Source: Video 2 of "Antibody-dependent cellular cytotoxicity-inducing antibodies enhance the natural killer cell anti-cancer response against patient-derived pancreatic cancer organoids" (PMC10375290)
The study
The authors grow organoids from the pancreatic tumours of four patients, add IL-2-activated NK cells from healthy blood donors, with or without antibodies against PD-L1 or HER2, and follow organoid cell death by live imaging.

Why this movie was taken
It belongs to a set comparing organoids alone with organoids given different NK cell doses. Here about 200 organoids (100 µm or smaller at seeding) were seeded per well with 20,000 NK cells, roughly 2 NK cells per organoid cell, on a basement membrane extract layer; no antibody is listed. Organoids were pre-labelled with CellTracker Red (red); NK cells were not given a dye and are seen in brightfield only. Green is a caspase-3/7 dye in the medium, reporting apoptosis. Single panel, brightfield plus fluorescence, 10x, one image every 30 min for 24 h; clock at lower right. Scale bar 400 µm; field 1.40 x 1.15 mm. The patient line and NK donor are not stated.

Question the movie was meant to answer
At this NK cell dose, how do the NK cells and organoids behave over 24 h, and does the apoptotic signal in the organoids change?

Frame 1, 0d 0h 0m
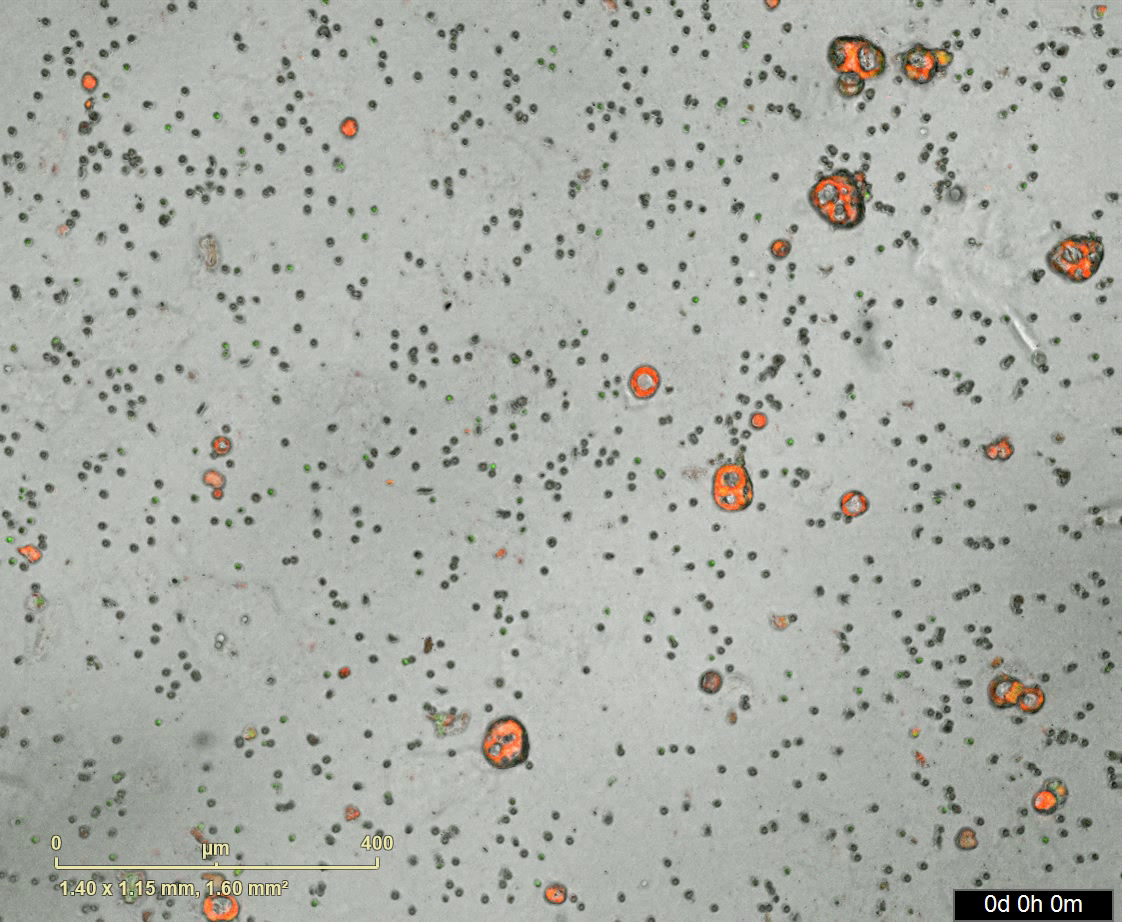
Pancreatic tumour epithelial cells, marked by CellTracker Red in their cytoplasm, lie on basement membrane extract as organoids, sharing the layer with unlabelled NK cells. The larger organoids, roughly 50-70 µm across, have their labelled cells arranged around one or several dye-free spaces, probably lumens, so they seem to keep epithelial organisation; others are only small clumps or single cells.

NK cells are known to crawl, test targets through activating and inhibitory receptors, and, where activation wins, form a synapse and release perforin and granzymes or engage death receptors. Both routes can activate caspase-3/7, which the dye in the medium reports. IL-2 has primed these NK cells, so the experiment asks whether, at about two per organoid cell and without a listed antibody, they find organoids and raise that signal.

At this point the encounter has barely begun. Most NK cells are round, about 10 µm, and scattered singly; a few cluster beside the larger organoids, which could be early contact or chance settling. Caspase signal is largely absent from the organoids' epithelium. It appears in scattered NK-sized cells, probably NK cells dying after handling, and in debris and a few small clumps at organoid edges. That is the baseline death against which any killing must be judged.

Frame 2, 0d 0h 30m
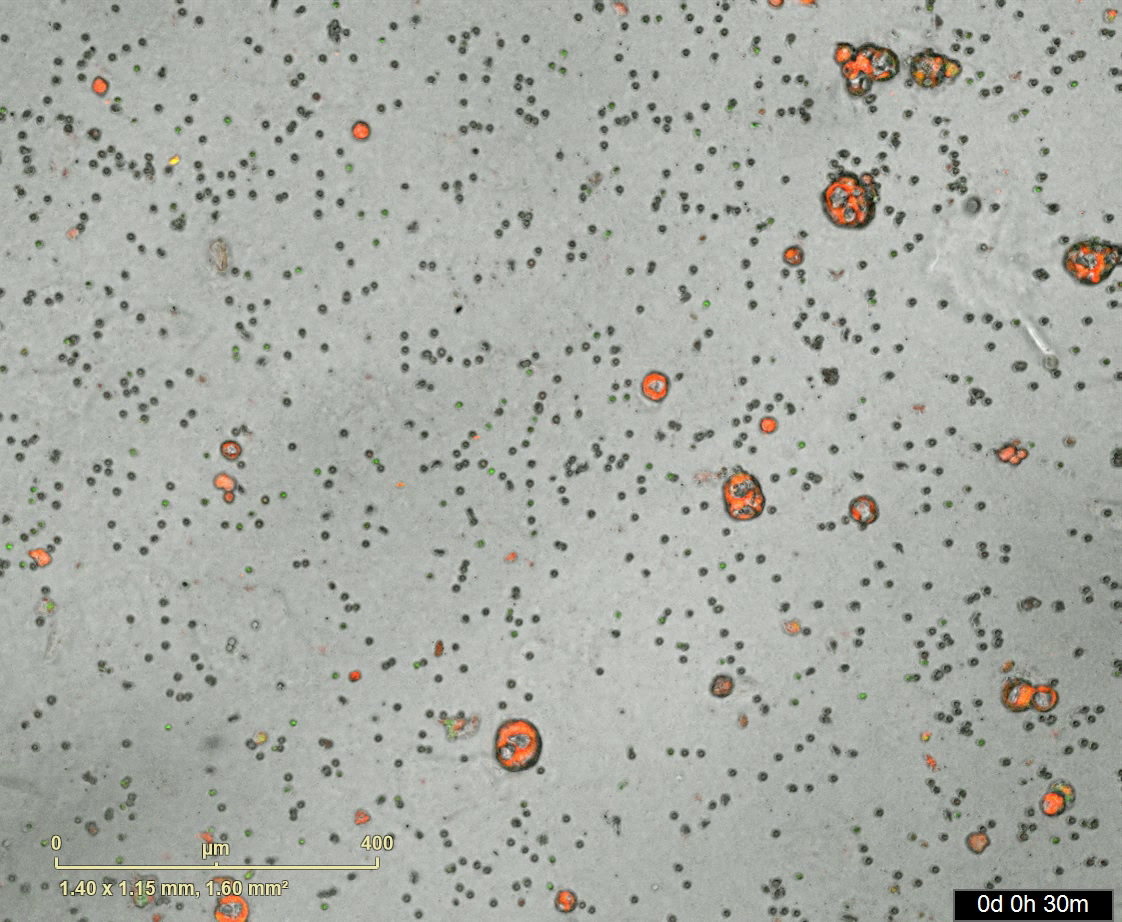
NK cells are starting to regroup, but most have hardly travelled in this first half hour. Once the whole-field shift between frames is allowed for, many of the same round cells keep the same neighbours, so most are probably still settling or only probing locally. A few have moved enough to form tighter clumps; IL-2-activated NK cells commonly adhere to one another in this way in culture.

At the organoids, contact looks slightly greater: dark NK-sized cells now crowd one side of the organoid at the field's edge, and the group above its large neighbour persists, which makes adhesion there more plausible than chance settling. Several organoids also show a different arrangement of labelled cells and dye-free spaces. Active epithelial reshaping, rotation on the soft matrix or a small focus change could each explain that.

Caspase-3/7 signal does not clearly rise in the organoids. Faint specks at a few rims may belong to attached NK cells or debris, so contact precedes any clear apoptotic response so far.

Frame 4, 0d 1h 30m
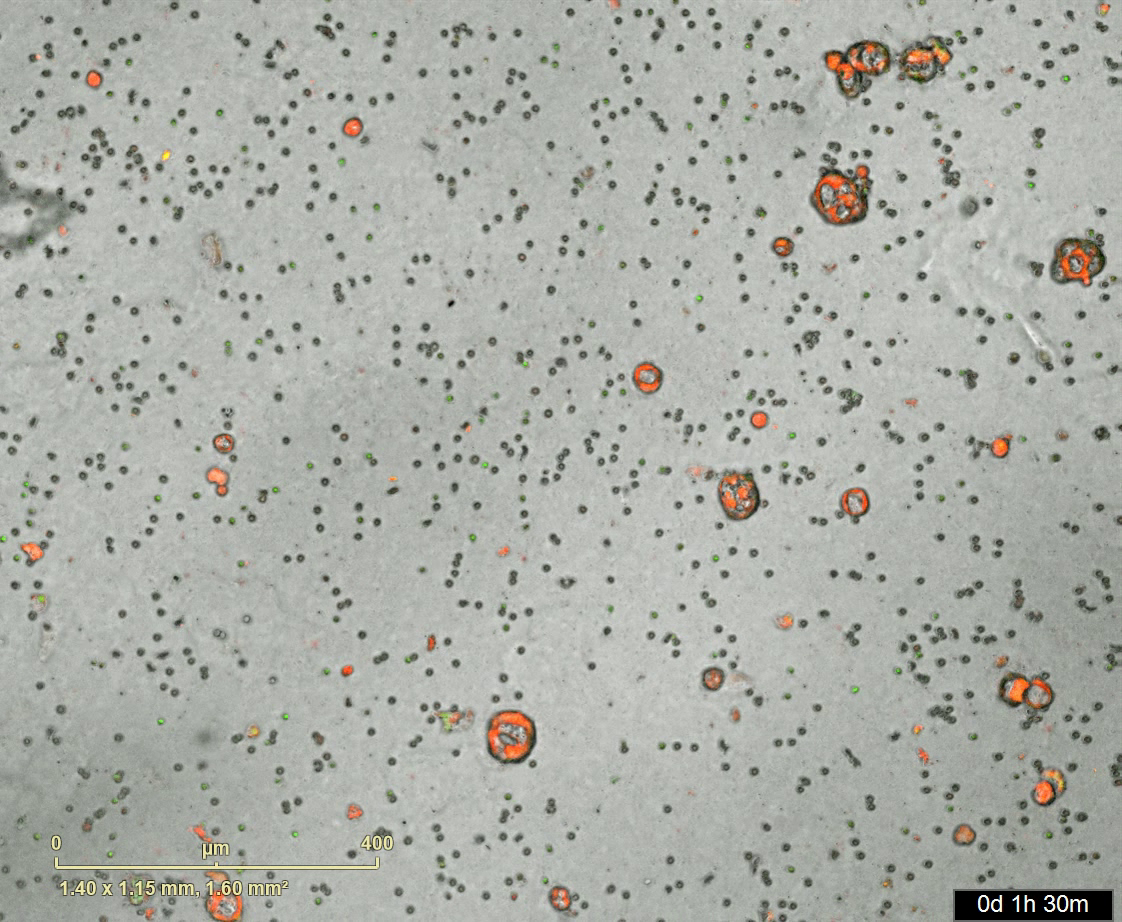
The tumour epithelium is remodelling faster than the NK cells are gathering on it. A small three-lobed clump draws together within the hour into one compact, rounded body. Cadherin adhesion and cortical actomyosin tension could pull it together; cells rounding up as they die would look similar, but its caspase-3/7 signal does not clearly rise. In the larger organoids, dye-free spaces keep changing shape and position, and the large lower organoid now shows one elongated space where two were visible. Change across successive frames makes epithelial movement or rotation likelier than a single focus shift, though it does not prove that lumens fused.

Most NK cells still hold nearly the same neighbours, while small clumps loosen and reform. Some stay beside the large upper organoid and the one near the field's edge, with no broad recruitment. Strong caspase signal remains mainly in scattered NK-sized cells and in clumps already positive, so any lethal contacts have not yet produced a clear organoid response.

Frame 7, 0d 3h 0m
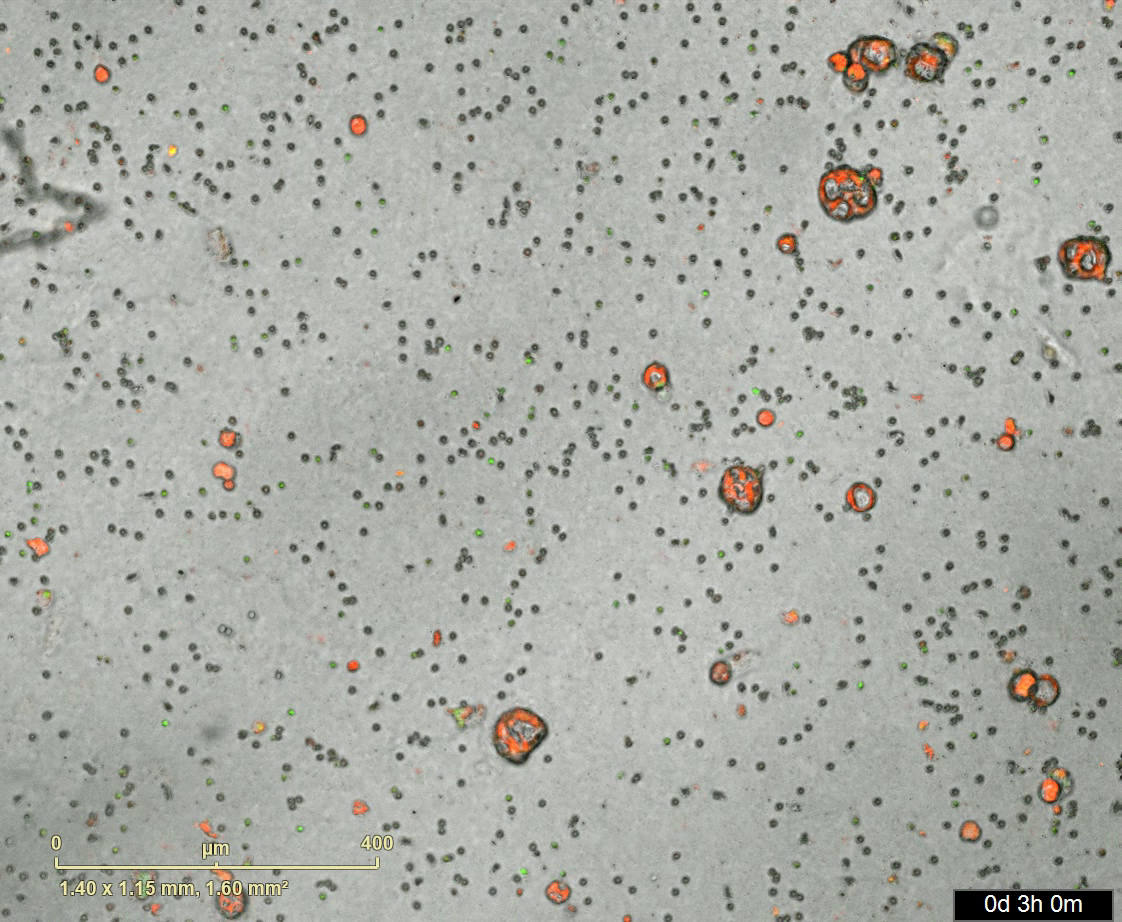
The first clear apoptosis in an organoid wall is now emerging, while most epithelium stays alive enough to keep reshaping. The small round organoid near mid-field, a clean CellTracker Red ring until 2 h 30 min, shows a caspase-3/7-positive body in its wall at 3 h, with a pale, swollen remnant just outside the same spot. An NK-sized cell touched the wall nearby half an hour earlier, so a contact kill is plausible, but shedding of a damaged cell would look similar. A small caspase spot also appears and persists where a tumour cell adjoins the large upper organoid; that one could be a dying NK cell.

On the upper pair, an outer lobe that carried mixed caspase signal from the start turns pale and swollen. Membrane leakage late in death could cause that, although tilt or focus could also weaken its dye.

Elsewhere, the large lower organoid turns from round to angular as one side bulges, without broad caspase activation. A compact tumour-cell body, probably the one that drew together earlier, separates into two lobes, so its compaction was reversible rather than a sign of death. Only about a quarter of NK cells move more than 6 µm in 30 min, and recruitment remains limited.

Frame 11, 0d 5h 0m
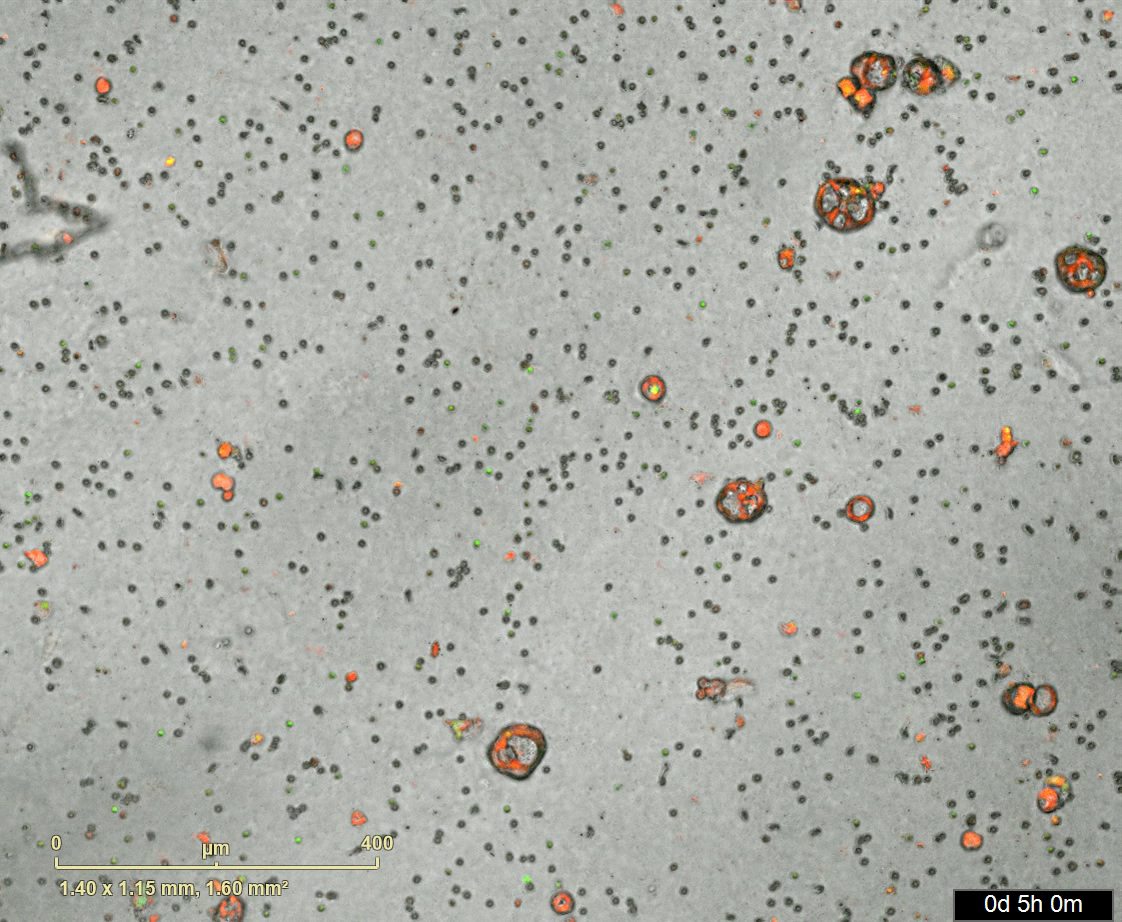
Apoptosis is now spreading through the small tumour structures, while the large organoids mostly hold out. In the small mid-field organoid, a caspase-3/7-positive body lies inside the lumen from 3 h 30 min, half an hour after one appeared in the wall, and the CellTracker Red ring stays closed around it. Extrusion of a dying wall cell into the lumen would fit, though rotation could bring an outer body over the centre. The ring also becomes smaller and fainter, so the loss may involve more than that cell.

In the two-lobed clump that had compacted and separated, one lobe gains caspase signal; its partner then loses its round outline. The small lobes attached to the upper pair also become caspase-positive. A round tumour clump below mid-field breaks within the last half hour into several rounded bodies with little caspase signal, as failing adhesion or early fragmentation would produce, and a small organoid below the large upper one turns ragged.

The large upper organoid keeps its lumens and rim spot. The large lower one puts out a bulge, then rounds up around a wider space, so its epithelium seems mechanically active.

NK cells touch some affected clumps without converging broadly. A few local contacts could kill small targets, but stress from dissociation would also hit these first.

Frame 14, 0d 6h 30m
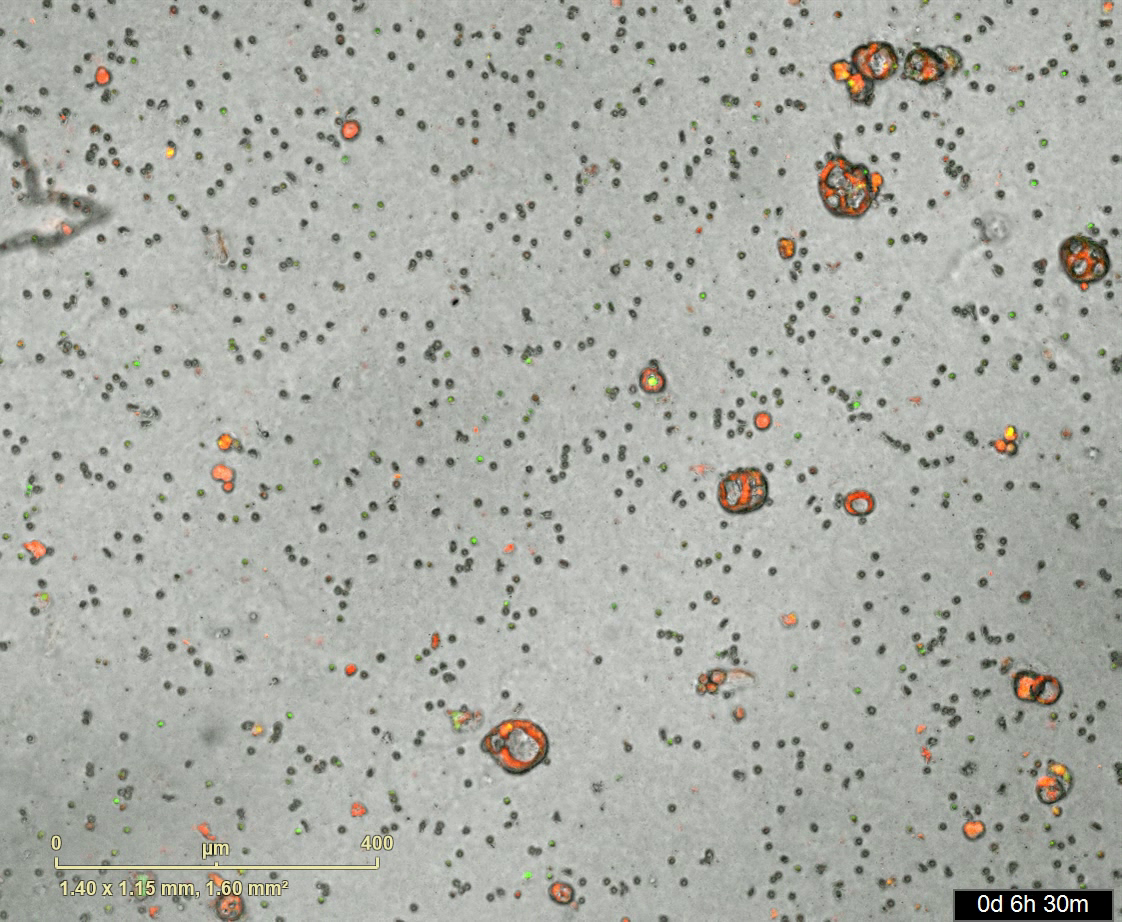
Caspase activation is becoming more local to one large organoid, the first sign that a big target may be giving way. In the large upper organoid, the rim spot becomes several caspase-positive points around the junction with the attached tumour cell. That cell shifts toward combined CellTracker Red and caspase signal, and the wall beside it turns indented and granular. NK-sized cells line this edge, which would fit contact killing, but no single attack can be followed at 30 min intervals.

The small clump below it, ragged earlier, compacts and gains weak caspase signal, so apoptosis is now likely there. The two-lobed clump breaks into three rounded bodies, one strongly positive, consistent with loss of adhesion during apoptosis.

Other organoids resist. Near mid-field, the larger one rearranges from several dye-free spaces to two main ones divided by a band of cells, without clear caspase activation. The large lower one pushes out a bulge again and gains one small caspase spot in its wall that lasts from 5 h 30 min, probably a single dying cell in an otherwise intact ring. NK cells form short chains, but most remain scattered.

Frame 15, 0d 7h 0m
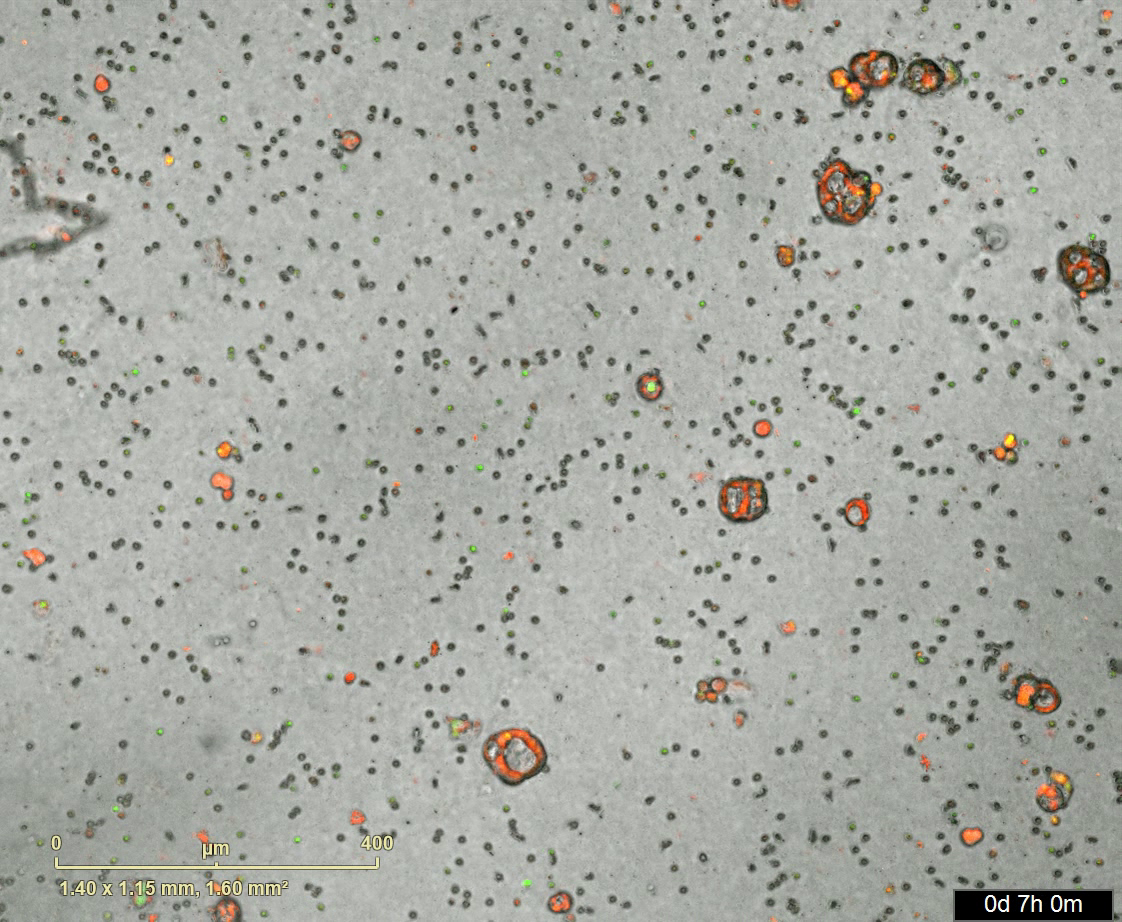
Death is progressing within clumps already affected rather than spreading to new large organoids. In the three-body clump, the strongly caspase-positive body stays bright, a second shifts toward mixed CellTracker Red and caspase signal, and the third turns pale with little CellTracker Red left, as expected if its membrane is leaking late in apoptosis. A rounded tumour body in the upper left becomes patchy and less evenly labelled just as a few NK-sized cells press against its side. It keeps its outline, much of its dye and no clear caspase signal, so reshaping during contact is likelier than lysis, although sublethal damage cannot be excluded.

The large upper organoid keeps its caspase points and attached positive cell, and the notch beside them deepens. Its other lumens persist, so damage still looks local. The large lower organoid draws in its bulge and rounds up again with its single caspase spot still in the wall, while the larger mid-field one keeps its dividing band without clear activation. NK cells remain at several rims, some elongated as if crawling, but do not gather broadly.

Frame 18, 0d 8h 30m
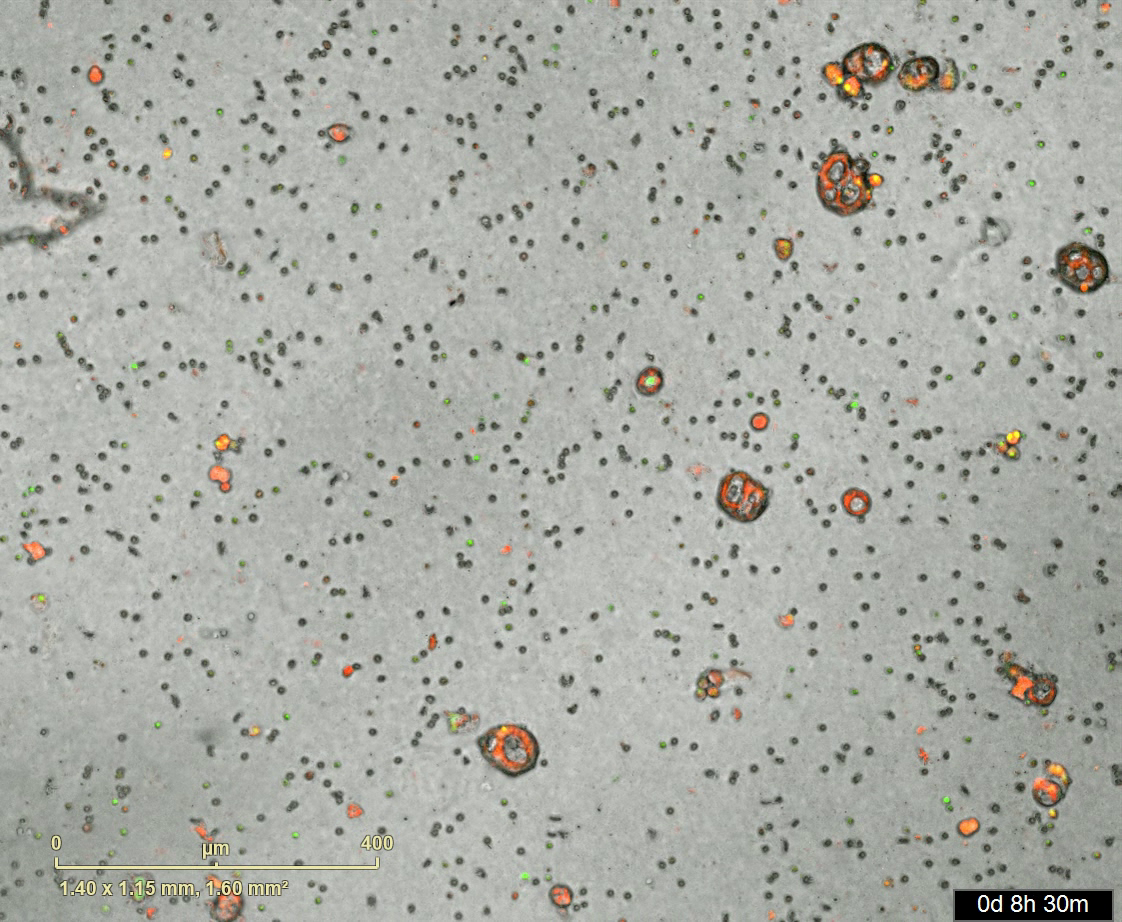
Tumour clumps are still dying piece by piece, and a two-part organoid toward the lower right is the new site of disruption. The weakly labelled part of its compact lobe loses its rounded outline, and a string of ragged cells and debris trails from it, faintly caspase-3/7-positive, while a brightly labelled core keeps its CellTracker Red. The neighbouring ring dims but stays closed around its lumen. NK-sized cells lie along the debris, so contact damage is plausible, but mechanical shedding could also explain the change.

In the three-body clump, the pale body gains a caspase-positive centre and the mixed one shrinks, consistent with advancing apoptosis. Fragments of the clump that broke up below mid-field also begin to gain signal, which makes early apoptosis likelier there. The large upper organoid keeps its rim points and lumens, so its injury has not clearly spread inward. Other large organoids still remodel: the mid-field one tilts its dividing band, and the large lower one narrows its lumen and becomes pointed on one side, its wall spot unchanged.

The upper-left tumour body turns spindle-shaped and retains dye, with NK-sized cells still beside it. NK cells are becoming more motile: about 35-40% now move more than 6 µm in 30 min, against about a quarter earlier, yet most remain scattered.

